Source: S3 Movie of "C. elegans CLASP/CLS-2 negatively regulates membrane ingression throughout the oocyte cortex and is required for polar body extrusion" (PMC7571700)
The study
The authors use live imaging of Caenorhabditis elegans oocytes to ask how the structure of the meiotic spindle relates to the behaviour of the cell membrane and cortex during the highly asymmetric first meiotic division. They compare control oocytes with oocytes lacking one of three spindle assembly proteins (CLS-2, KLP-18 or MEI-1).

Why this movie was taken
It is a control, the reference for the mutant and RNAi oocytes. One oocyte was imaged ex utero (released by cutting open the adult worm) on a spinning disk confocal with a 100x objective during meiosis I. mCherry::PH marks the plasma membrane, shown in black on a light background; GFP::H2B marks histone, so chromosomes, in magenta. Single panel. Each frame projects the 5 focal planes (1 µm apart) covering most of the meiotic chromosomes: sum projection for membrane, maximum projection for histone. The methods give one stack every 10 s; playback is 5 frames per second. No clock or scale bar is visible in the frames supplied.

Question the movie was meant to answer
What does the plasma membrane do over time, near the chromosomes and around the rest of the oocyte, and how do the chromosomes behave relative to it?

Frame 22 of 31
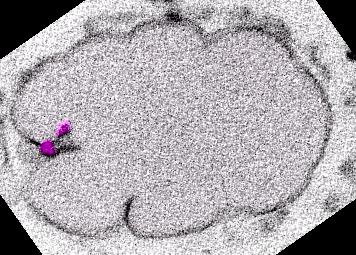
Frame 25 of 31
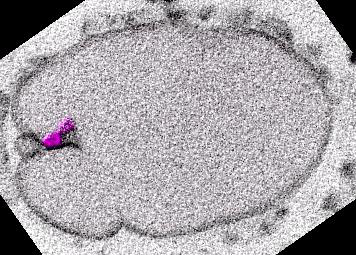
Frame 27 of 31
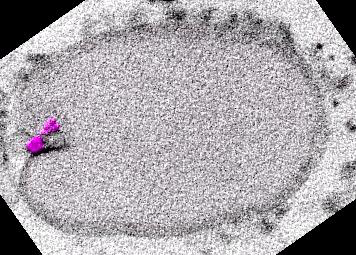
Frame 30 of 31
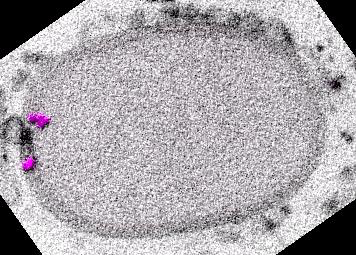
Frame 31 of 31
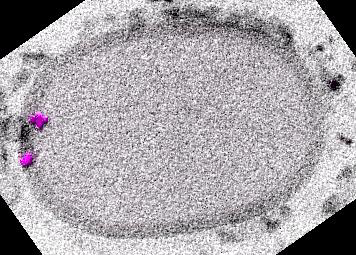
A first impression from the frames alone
The outer chromosome set appears to leave the neck of the rounded compartment, which ends without visible chromatin. Frames: in frames 23-25 a small membrane-bound compartment narrows to a neck at the outer set, as a nascent polar body would. By frames 28-31 the outer set lies to one side along the oocyte margin, while the compartment sits outside the dense band, between the two sets and nearer the retained set. No histone signal is visible inside it. Established: a first polar body should enclose the outer set. Inference: either the compartment is only a cytoplasmic bleb and the real polar body is elsewhere, or the outer set slipped out of the neck as the pocket everted, which would threaten extrusion even in a control. The notes record an empty compartment but not this change of partner. Rotation of the oocyte or overlap in the 5-plane projection could mimic it.

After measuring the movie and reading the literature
Empty membrane bubble beside the extruded chromosomes
In one normal worm egg, and clearly in one of four treated eggs whose films were opened, a small membrane bubble with no detectable chromosomes ended up beside the chromosome set being ejected; the authors appear to score both eggs as successful ejections, and what the bubble is has not been tested.

The decisive test, reading single focal planes to see whether the bubble is closed and separate from the polar body, cannot be run on these projections. Stable extrusion is also untested, because the movie stops about 30 s after the event.

When a worm oocyte divides at meiosis I, the furrow should expel the outer chromosome set in a tiny polar body. In this control a rounded membrane compartment forms at the furrow mouth, outside the outer set (frames 23-25), and a similar one lies at the oocyte surface in frames 28-30, with the outer set off to one side. Wall radius is about 10 px in both periods, though the automatic fit disagrees in frame 28. Histone colour inside is more than tenfold below the sets, but in some frames a little above cytoplasm, so 'no resolved chromatin' is the limit.

Between frames 27 and 28 the outer set moves 18.6 px and separation rises from 22.9 to 40.9 px. The set was never seen inside the compartment, so it cannot be said to leave it. A measurement against simple tracking: the outer set's area roughly halves and the two sets' size order reverses. The shorter path favours unchanged identities.

Among five other movies, one klp-18 oocyte (S7) clearly repeats the end state, and S8 does so partly. The other control, S4, cannot test it. In S9, a mei-1 oocyte, a lobe lies beside the chromosomes before extrusion fails. The bubble therefore does not predict success or failure.

The best reading, at about 50%, is a lobe or sac left at the furrow mouth, with chromosomes leaving beside it and eversion laying the two side by side. The main rival is that the ring is the cytoplasmic part of the same polar body, as Fig 3A suggests. Threatened extrusion is possible but weakly supported: the set stays compact and separate to the last frame.

The source paper pictures this. S2 Fig row 7 at 270 s appears to be this oocyte, grouped as 'PB is extruded', and S5 Fig row 4 appears to be S7. The passages read do not mention an empty sac. S11 Fig, which may include this oocyte in a single plane, was not opened. What remains is an unremarked detail in one control and one klp-18 oocyte: a membrane ring at the spindle site should be checked for chromosomes before it is called the polar body.

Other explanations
1. Same polar body, ring as its cytoplasmic part with chromosomes against one wall. For: Fig 3A, and S8/Fig 3F, show ring and set attached; in S7 they touch. Against: in main frames 29-30 ring and set centres are about 35 px apart. About 28%.
2. The outer set slipped back and extrusion is failing. For: it lies at the margin, the movie ends early, and S9 shows a lobe before failure. Against: it stays compact and 41-46 px from the other set through frame 31; the authors appear to score extrusion. About 10%.
3. Unrelated outside vesicle, or an oocyte lobe overlapping in projection. For: other debris outside, and no z-planes. Against: it appears in the furrow mouth and a like ring occurs in S7. About 12%.
4. Independent uncertainty: swapped set labels at 27-28, about 12%. For: area order reverses. Against: path length, and the upper set is irregular and on the oocyte side of the band. The empty ring does not depend on the labels.
5. Whole-oocyte rotation in plane: the outline does not turn with the spindle. Rotation out of plane may contribute.

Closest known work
PMC7571700 (source, opened; the nearest): pictures the same end state, appears to score it as extruded, and describes polar body formation as bleb-like. Left as new: only the remark that the ring lacks resolved chromatin and lies beside the outer set, in 1 control and 1 klp-18 oocyte. 
PMC10569601 (2023 follow-up; word search only): no match for vesicle, bleb, empty, lobe, pinch, encapsulat, without chromosomes. 
PMC3179692 (mouse; search opening only, not opened): protrusion of the cortical cap during second polar body extrusion. 
PMC1635065 (C. elegans eggshell; search opening only, not opened): eggshell needed for extrusion; a different phenomenon.

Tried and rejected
Tint map to test for oocyte cytoplasm inside the sac: failed, chroma is compressed in blocks, so sac content is unknown. Automatic ring fit: agreed with hand centres in frames 23-25, 29 and 30, disagreed in 28; my earlier statement that it failed in all of 28-30 was wrong. Simple threshold merged the sets in 24-27; a two-component mixture split them, but its areas in merged frames are approximate. S4 as control comparison: uninformative. Literature searches for anucleate polar bodies or fragments found nothing closer.

